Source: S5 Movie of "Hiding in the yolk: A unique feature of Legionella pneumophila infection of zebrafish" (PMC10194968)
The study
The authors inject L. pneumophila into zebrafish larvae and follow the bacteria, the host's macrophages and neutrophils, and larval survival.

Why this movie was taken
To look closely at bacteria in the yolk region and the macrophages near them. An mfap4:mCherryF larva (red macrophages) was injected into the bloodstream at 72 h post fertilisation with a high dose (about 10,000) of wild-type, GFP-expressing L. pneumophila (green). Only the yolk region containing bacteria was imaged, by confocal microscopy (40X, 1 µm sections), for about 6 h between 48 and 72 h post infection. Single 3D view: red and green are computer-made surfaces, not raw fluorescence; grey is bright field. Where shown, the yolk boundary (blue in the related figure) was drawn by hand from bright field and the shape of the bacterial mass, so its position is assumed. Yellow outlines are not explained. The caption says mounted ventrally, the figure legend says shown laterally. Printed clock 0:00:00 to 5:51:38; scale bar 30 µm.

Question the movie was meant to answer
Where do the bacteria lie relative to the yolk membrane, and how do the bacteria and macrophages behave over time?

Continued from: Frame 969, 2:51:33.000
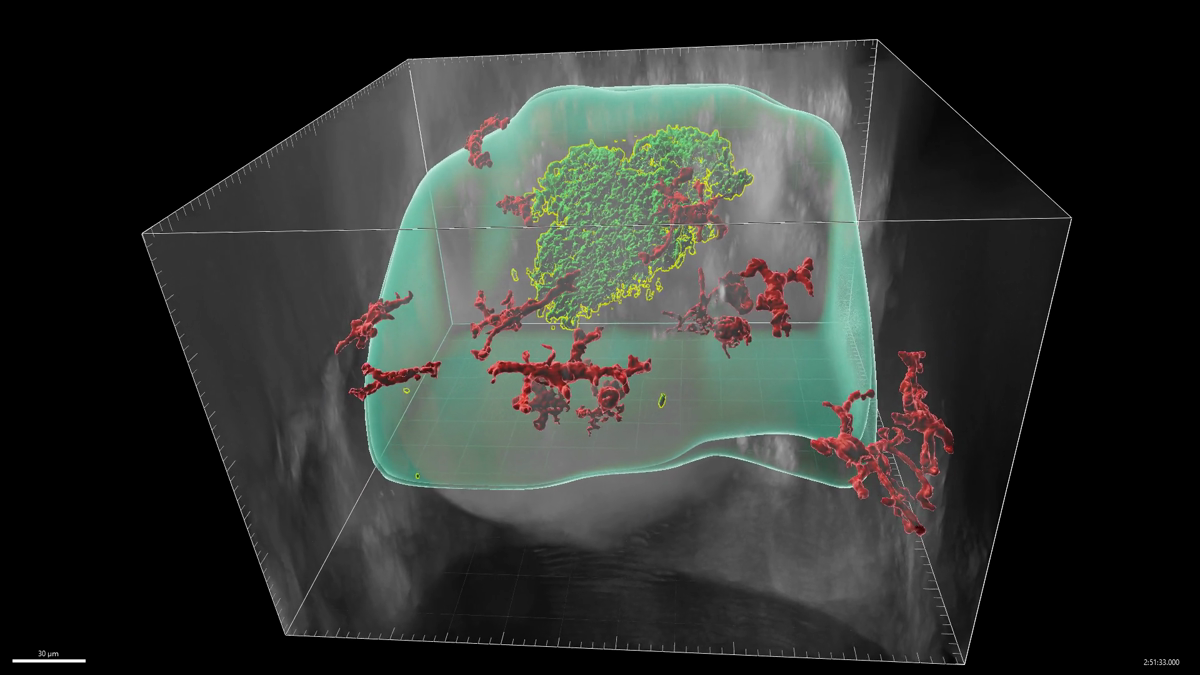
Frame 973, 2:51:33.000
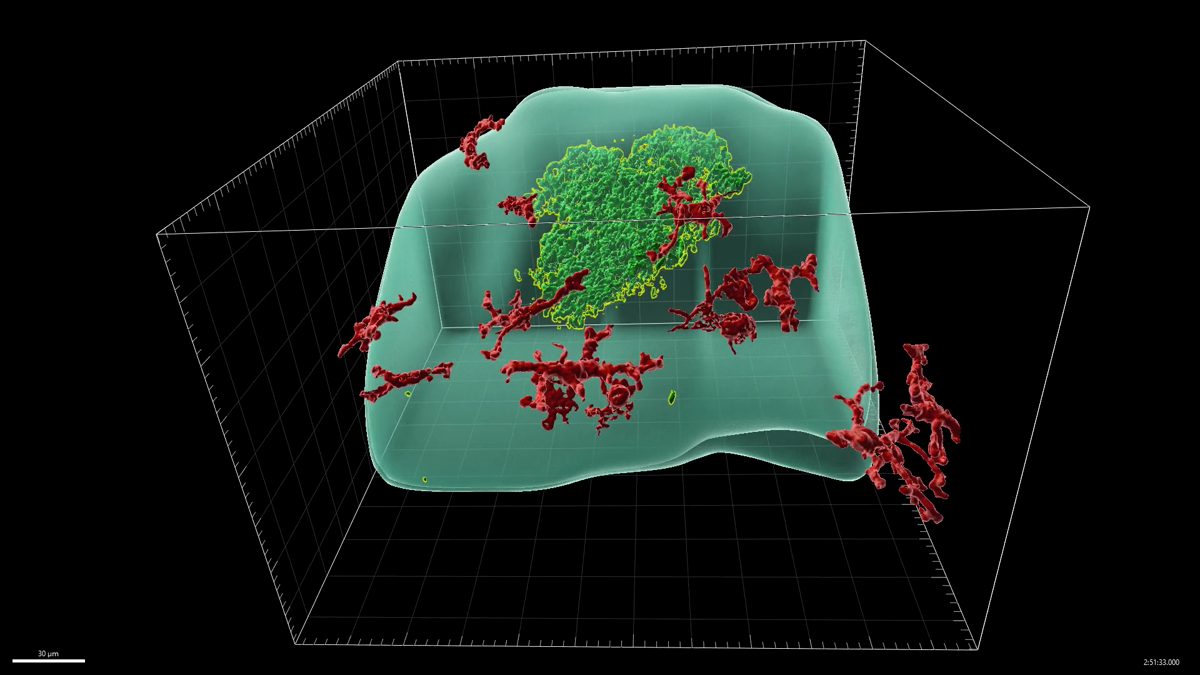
No biological time passes: the clock stays at 2:51:33, and the bright field is removed as the view shifts slightly, so the macrophages and *Legionella* are unchanged. The macrophage parts that looked dim, over the mass and in the clusters on the near flank, now look as vivid as their neighbouring arms, which confirms that the bright-field slice was veiling them.

The slice therefore shows that single clusters span several depths, with some arms in front of it and rounded parts behind, as expected of macrophages spread over a curved yolk. Vividness alone can't place a cell outside the yolk, though, because the bacterial mass, thought to lie inside, also shows clearly through the translucent surface. The edge-on views remain the better evidence for separation, and contact over the mass is still unresolved.

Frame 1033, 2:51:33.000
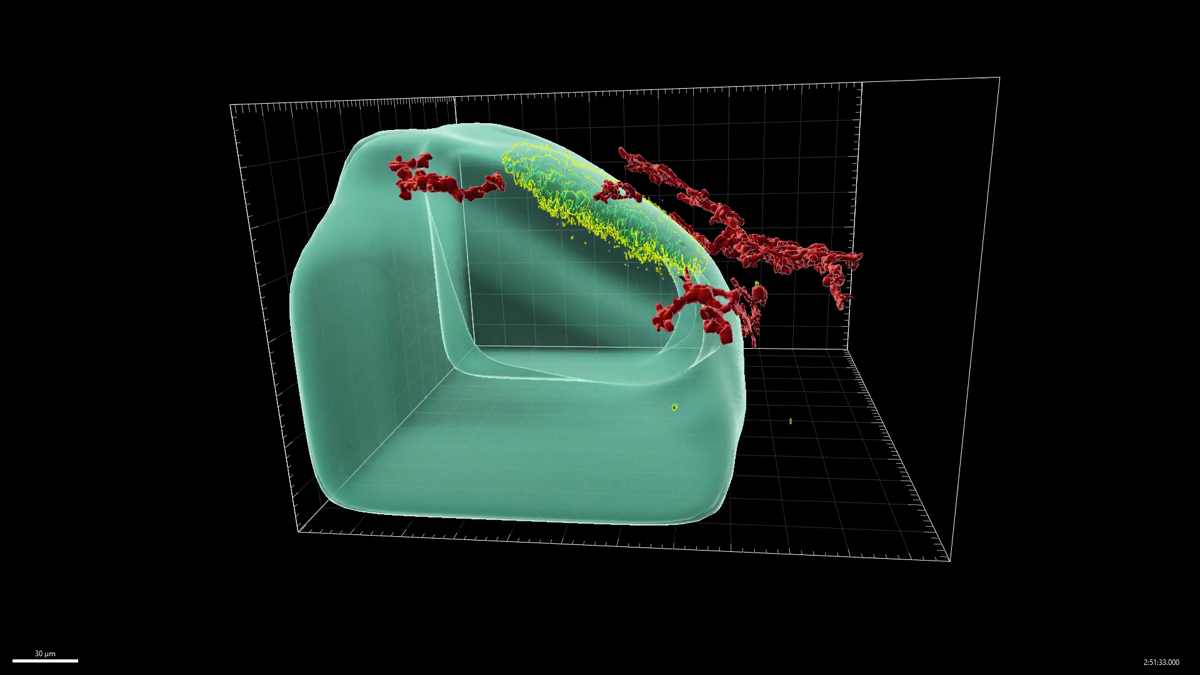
No time passes (the clock stays at 2:51:33), but the turn to edge-on shows that the macrophage stretched over the notched lobe is not inside the *Legionella* mass. It swings clear of the drawn yolk, leaving a visible gap, so its long arm only appeared to cross the bacteria. Most neighbours also form a thin sheet outside the yolk, while the mass remains a shallow lens beneath the outer face, consistent with a barrier. The cell by the near tip and a small one still overlapping the mass remain unresolved.

The isolated patch, probably the one a macrophage covered and left, now lies outside the drawn yolk among macrophages. This weakens my suggestion that the membrane shielded it: failed uptake or a small depth difference now seems likelier, unless the boundary is misplaced. The tiny signal near the yolk's corner also falls outside. The mass's fringed inner side could reflect inward growth, but blurring with depth could produce it too.

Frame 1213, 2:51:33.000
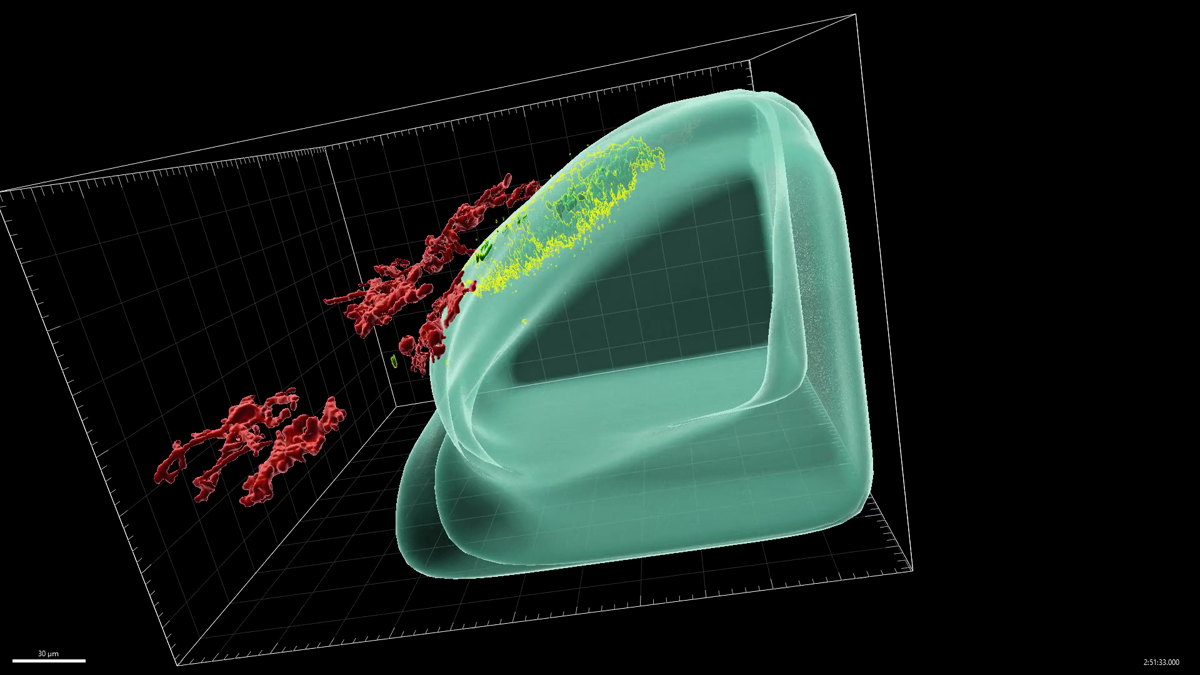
No biological time passes, because the clock stays at 2:51:33 throughout the turn, but more macrophages now prove separate from the *Legionella* mass. The cell by its near tip, unresolved before, slides right across the mass as the view rotates and then vanishes behind the yolk, so it probably lies on the outer flank, not among the bacteria. The cluster that overlapped the yolk's corner also swings well clear, so the macrophages seem to share the tissue outside the yolk while most bacteria stay just beneath its surface.

The barrier still looks imperfect on this side. A few bacterial fragments stand out unveiled along the outer face, with one macrophage pressed against the yolk close by. Those bacteria may have reached or crossed the membrane, or the hand-drawn boundary may be slightly too deep there. A small bacterial patch also sits outside, separated from the nearest macrophage by a gap, so this view shows no engulfment.

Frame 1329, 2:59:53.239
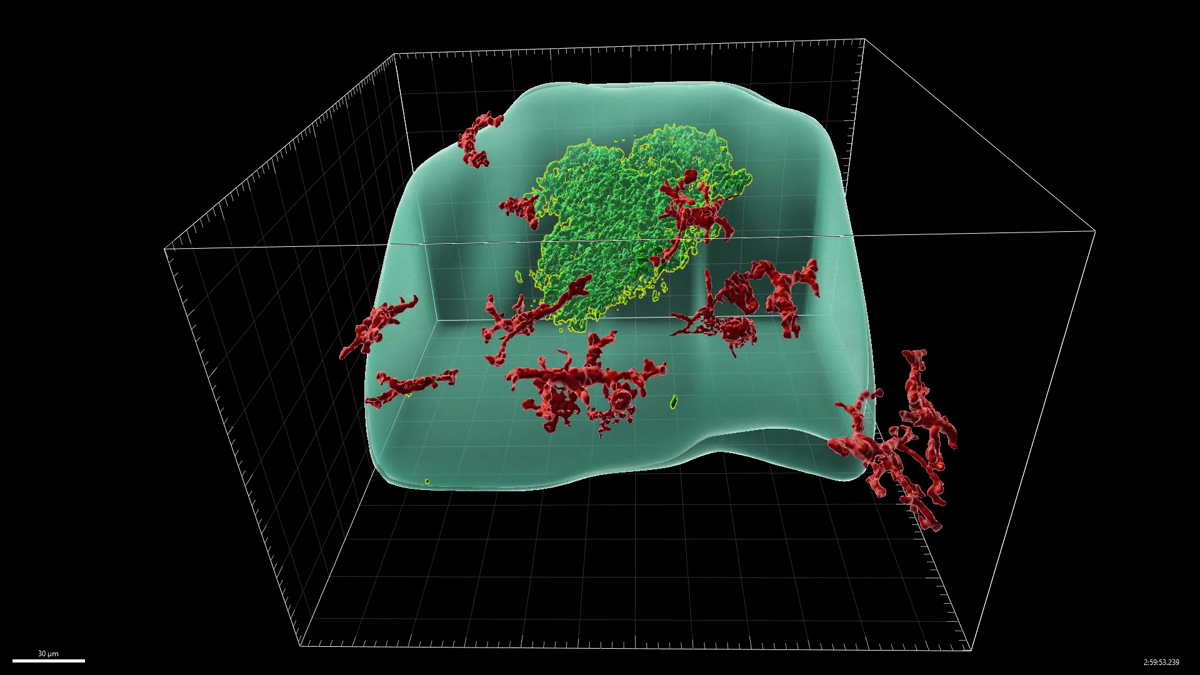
The macrophages and *Legionella* show no detectable change over these eight minutes. The clock restarts only after the view has turned back face-on, and from then on every cell keeps the same outline. Because the surfaces are sampled only about every nine minutes, this is probably the same time point still on display, so it is no evidence that the macrophages paused or the bacteria stopped growing.

The turn does test two apparent contacts. The shrunken bacterial patch that seems to touch an elongated macrophage near the yolk's edge appears well separated from it at an intermediate angle, so that overlap is probably projection. Whatever reduced the patch, this cell is not obviously holding it. The larger isolated patch looks close to a branched cluster edge-on but has a clear gap face-on, so it is probably not inside that cluster.

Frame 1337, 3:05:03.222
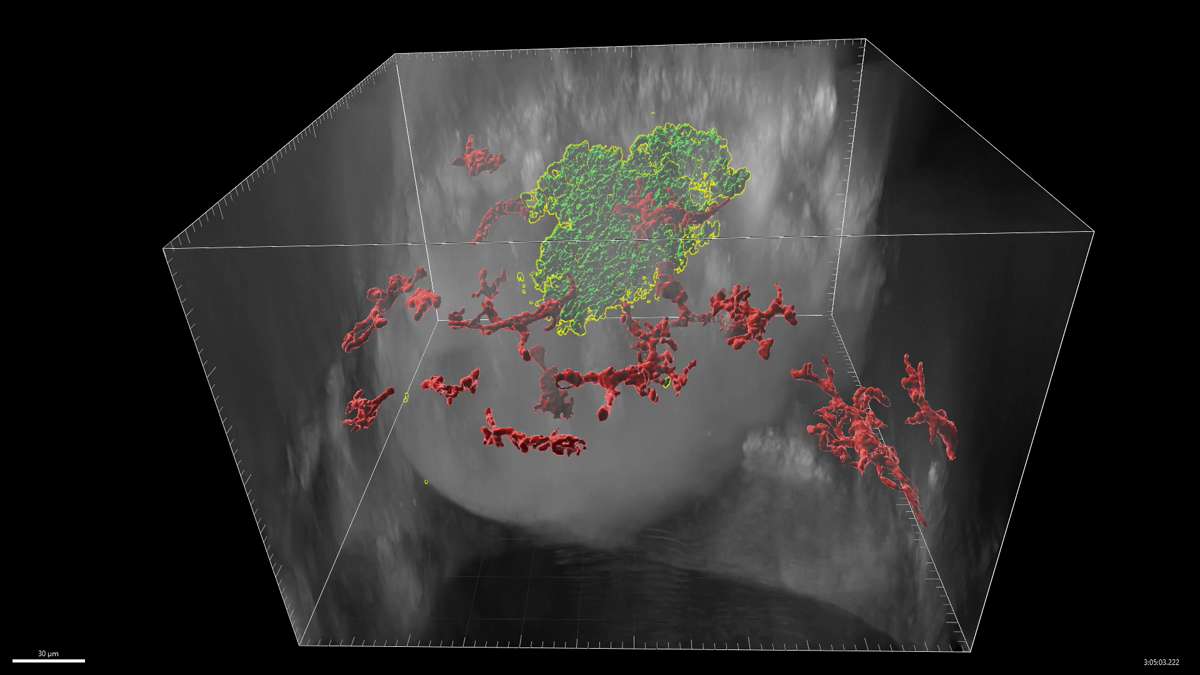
The macrophages are still actively exploring the yolk surface, and one now reaches bacteria lying apart from the main *Legionella* mass. All the cells change together after 3:00:29, which supports my view that their earlier stillness was a repeated time point. The jump covers about 9 minutes, so cell identities are uncertain.

On the near flank, the branched cluster spreads out and its arms now surround the isolated patch in projection. The patch had kept its place for the past 80 minutes, but has now shifted about 8 µm toward the mass, into those arms. That points to the macrophage pulling or pushing it, or taking it up, more than to simple overlap. Nearer the yolk edge, the elongated macrophage gives way to two separated cells, leaving the other, shrunken patch exposed between them.

Around the mass, a macrophage chain now links the neighbouring cluster to the margin, while the cell over the notched lobe stretches across it, dimmed by the returned bright field. The mass keeps its outline, showing no detectable clearance or growth despite renewed probing.

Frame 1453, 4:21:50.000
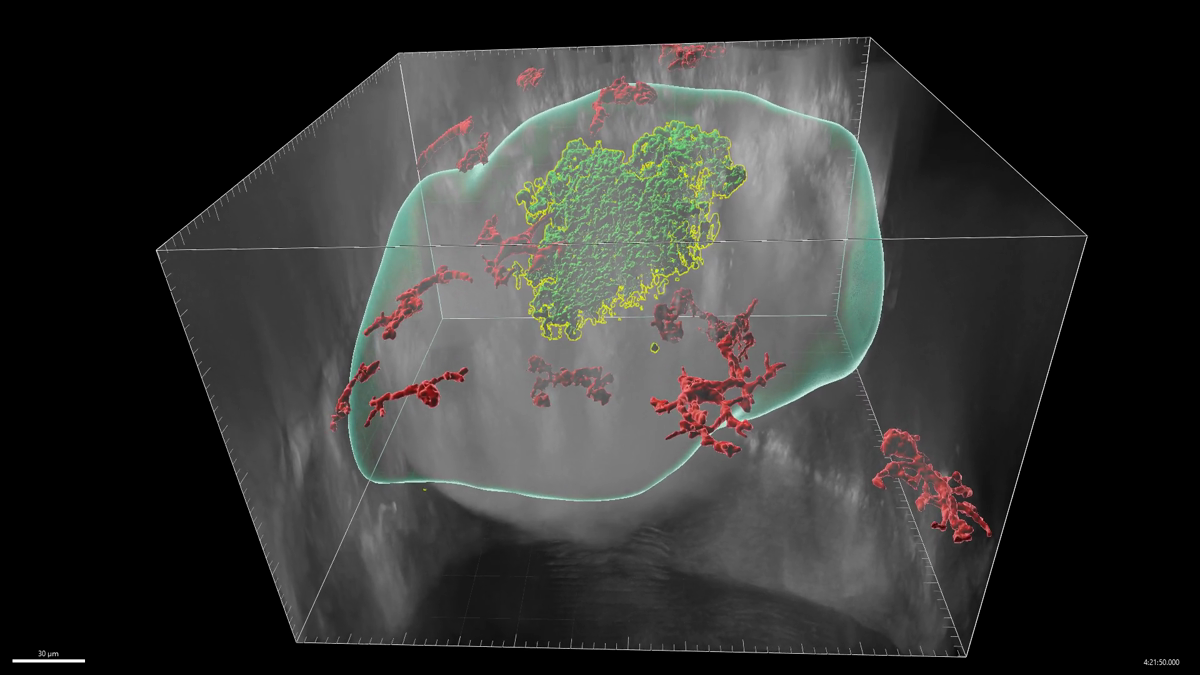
One macrophage cluster appears to move bacteria in these 77 minutes, even as the cells around the main *Legionella* mass disperse. The isolated patch travels stepwise toward the mass, roughly 25 µm in about 45 minutes from its old place, staying at or under the cluster's arms or briefly hidden behind them. By 4:21 the cluster has drawn back and the patch is left behind, still compact and slightly smaller. Repositioning by that cell, through pulling, pushing or temporary uptake, is the simplest reading; an unlabelled carrier such as a neutrophil remains possible. A second small signal appears briefly nearby at about 4:15, then goes.

The yolk-edge patch does the opposite: it breaks into fragments, dwindles from about 3:20 and is gone by 4:04. For most of that decline no macrophage overlies it, so masking or engulfment by an mfap4-positive cell is unlikely; dispersal, lysis or an unlabelled cell could explain it.

The gathering around the mass was temporary. The cell over the notched lobe leaves, others briefly cross, and by the end only one branched cell overlaps the margin. The mass keeps its two-lobed outline, with at most a few percent change in area, fitting a barrier or failed uptake.

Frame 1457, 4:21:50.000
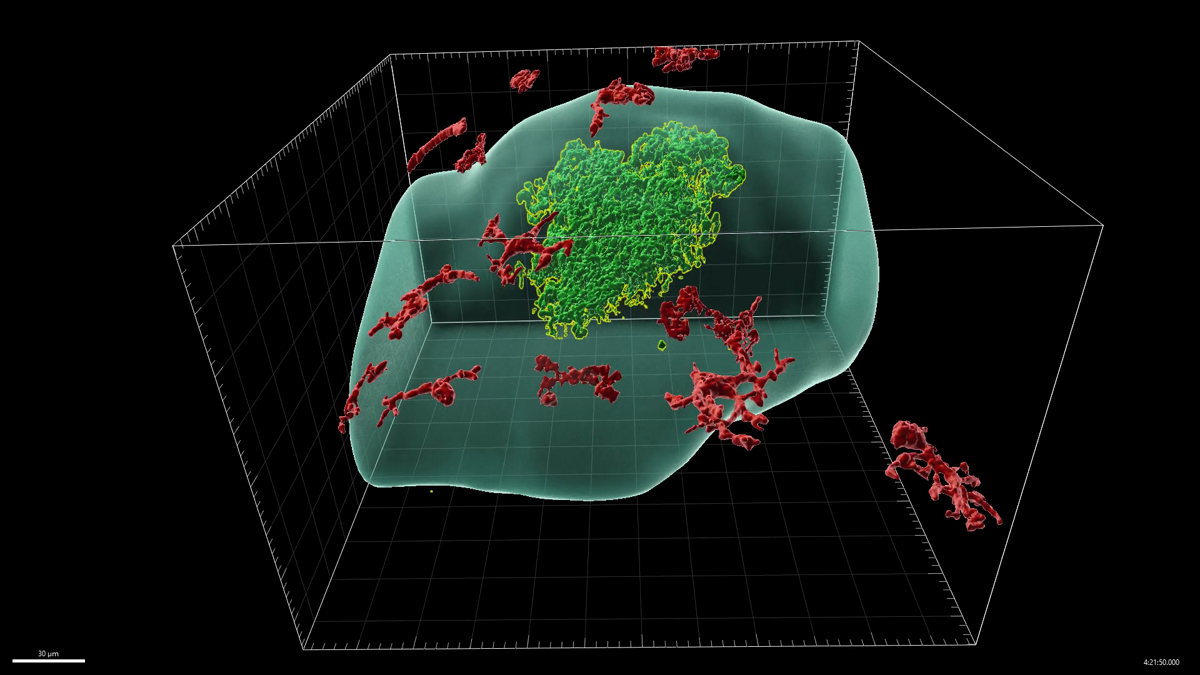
No biological time passes: the clock stays at 4:21:50, and only the bright field is removed as the view shifts slightly. The macrophages and *Legionella* are therefore the same cells in the same state. Several macrophages that looked faint, including the one at the mass's margin, now appear vivid, so the slice had been veiling them. That margin cell lays several arms over the edge of the bacteria and shifts slightly against them as the view tilts. It is probably nearer the viewer, as expected of a cell in the outer layer, though the tilt is too small to exclude contact.

The isolated bacterial patch remains compact and clear of its nearest macrophage. It shifts roughly with that cell rather than with the mass, hinting that it lies in the macrophages' layer. A tiny possible bacterial fleck also shows beside an arm of the branched cluster; its size and position cannot distinguish uptake from overlap.

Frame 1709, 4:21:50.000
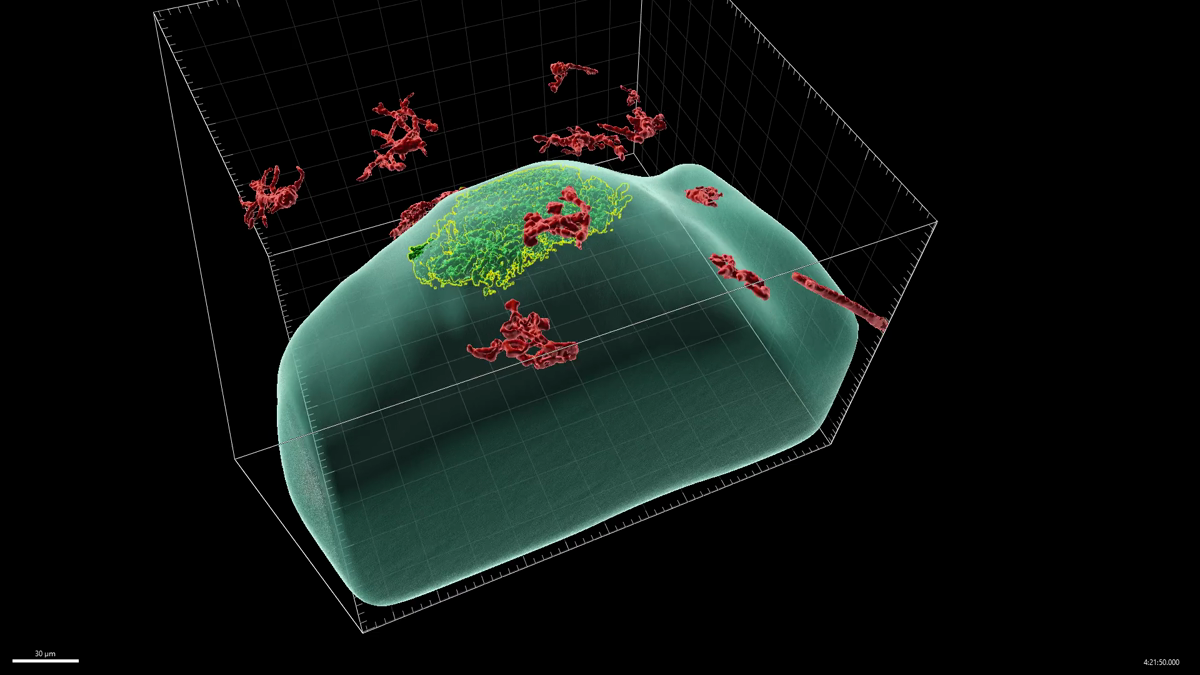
No biological time passes: the clock stays at 4:21:50 while the view turns to the opposite side of the yolk. The macrophages still form an outer layer hours into the recording. Edge-on, several stand above the crest with visible gaps, while the *Legionella* mass remains a shallow lens beneath it. Some macrophages look dim and seem to lie under the mass, but as the view tilts they probably reappear beyond the crest, which puts them on the far outer flank, not in the yolk. The cell that laid its arms over the mass's margin is probably among these, making direct contact less likely, though its identity is hard to follow.

Overlap again depends on angle: a branched macrophage that lay beyond the mass's notched end now appears over the bacteria. A small bacterial fragment at one end of the mass looks unveiled by the drawn surface, so some bacteria may lie at or outside the membrane, unless the boundary is slightly too deep there.

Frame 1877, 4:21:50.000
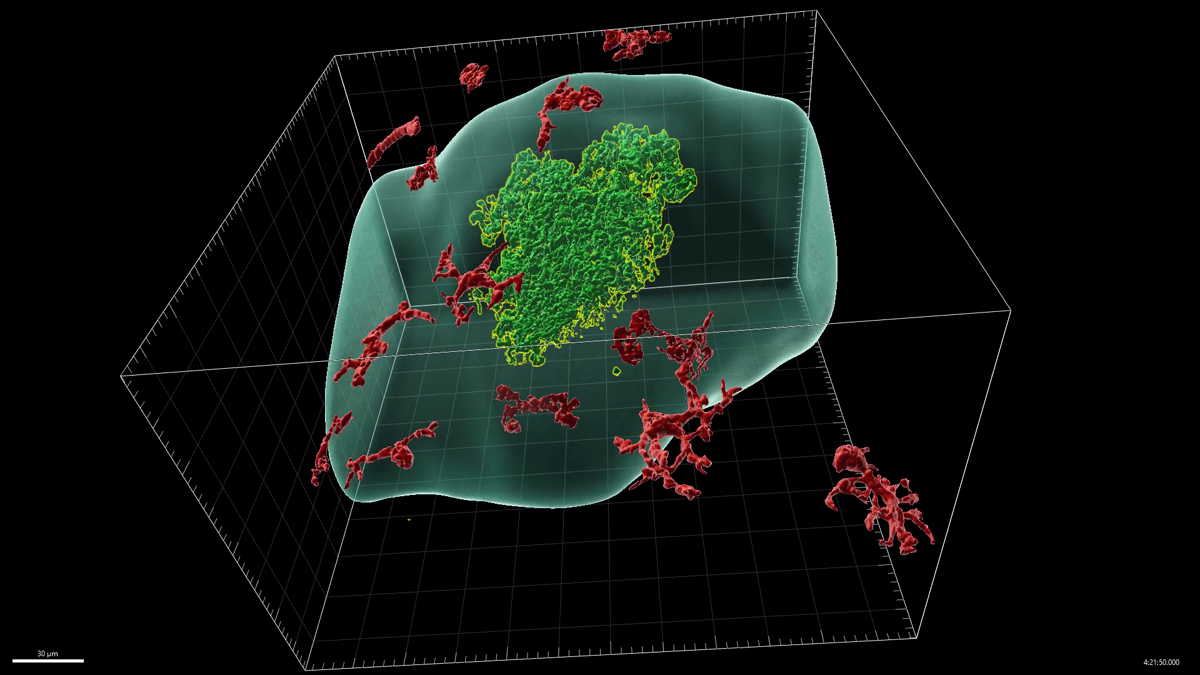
No biological time passes: the clock stays at 4:21:50 while the view turns past edge-on and back to face-on. The macrophages remain physically separate from most of the *Legionella*. The branched cell that overlapped the bacteria at the start probably swings above the crest, while the cell laying arms over the mass's margin sits beside it on the outer flank at an intermediate angle. Both overlaps therefore look like projection, though touching tips can't be excluded.

The macrophages again do not form one thin sheet: on the near flank, at least two branched cells stand well off the drawn yolk, probably tens of micrometres away, as one cluster did at 1:21. They may patrol overlying tissue rather than the yolk surface, unless the boundary is drawn too deep there. Only some macrophages may thus be close enough to probe the bacteria.

The mass is again a shallow lens edge-on, about a quarter as thick as it is long, as at 1:21, so it has not obviously thickened inward over three hours. Face-on it is two-lobed and about 100 µm long. The isolated patch lies near the branched cells but shows a gap face-on, so uptake is not evident.

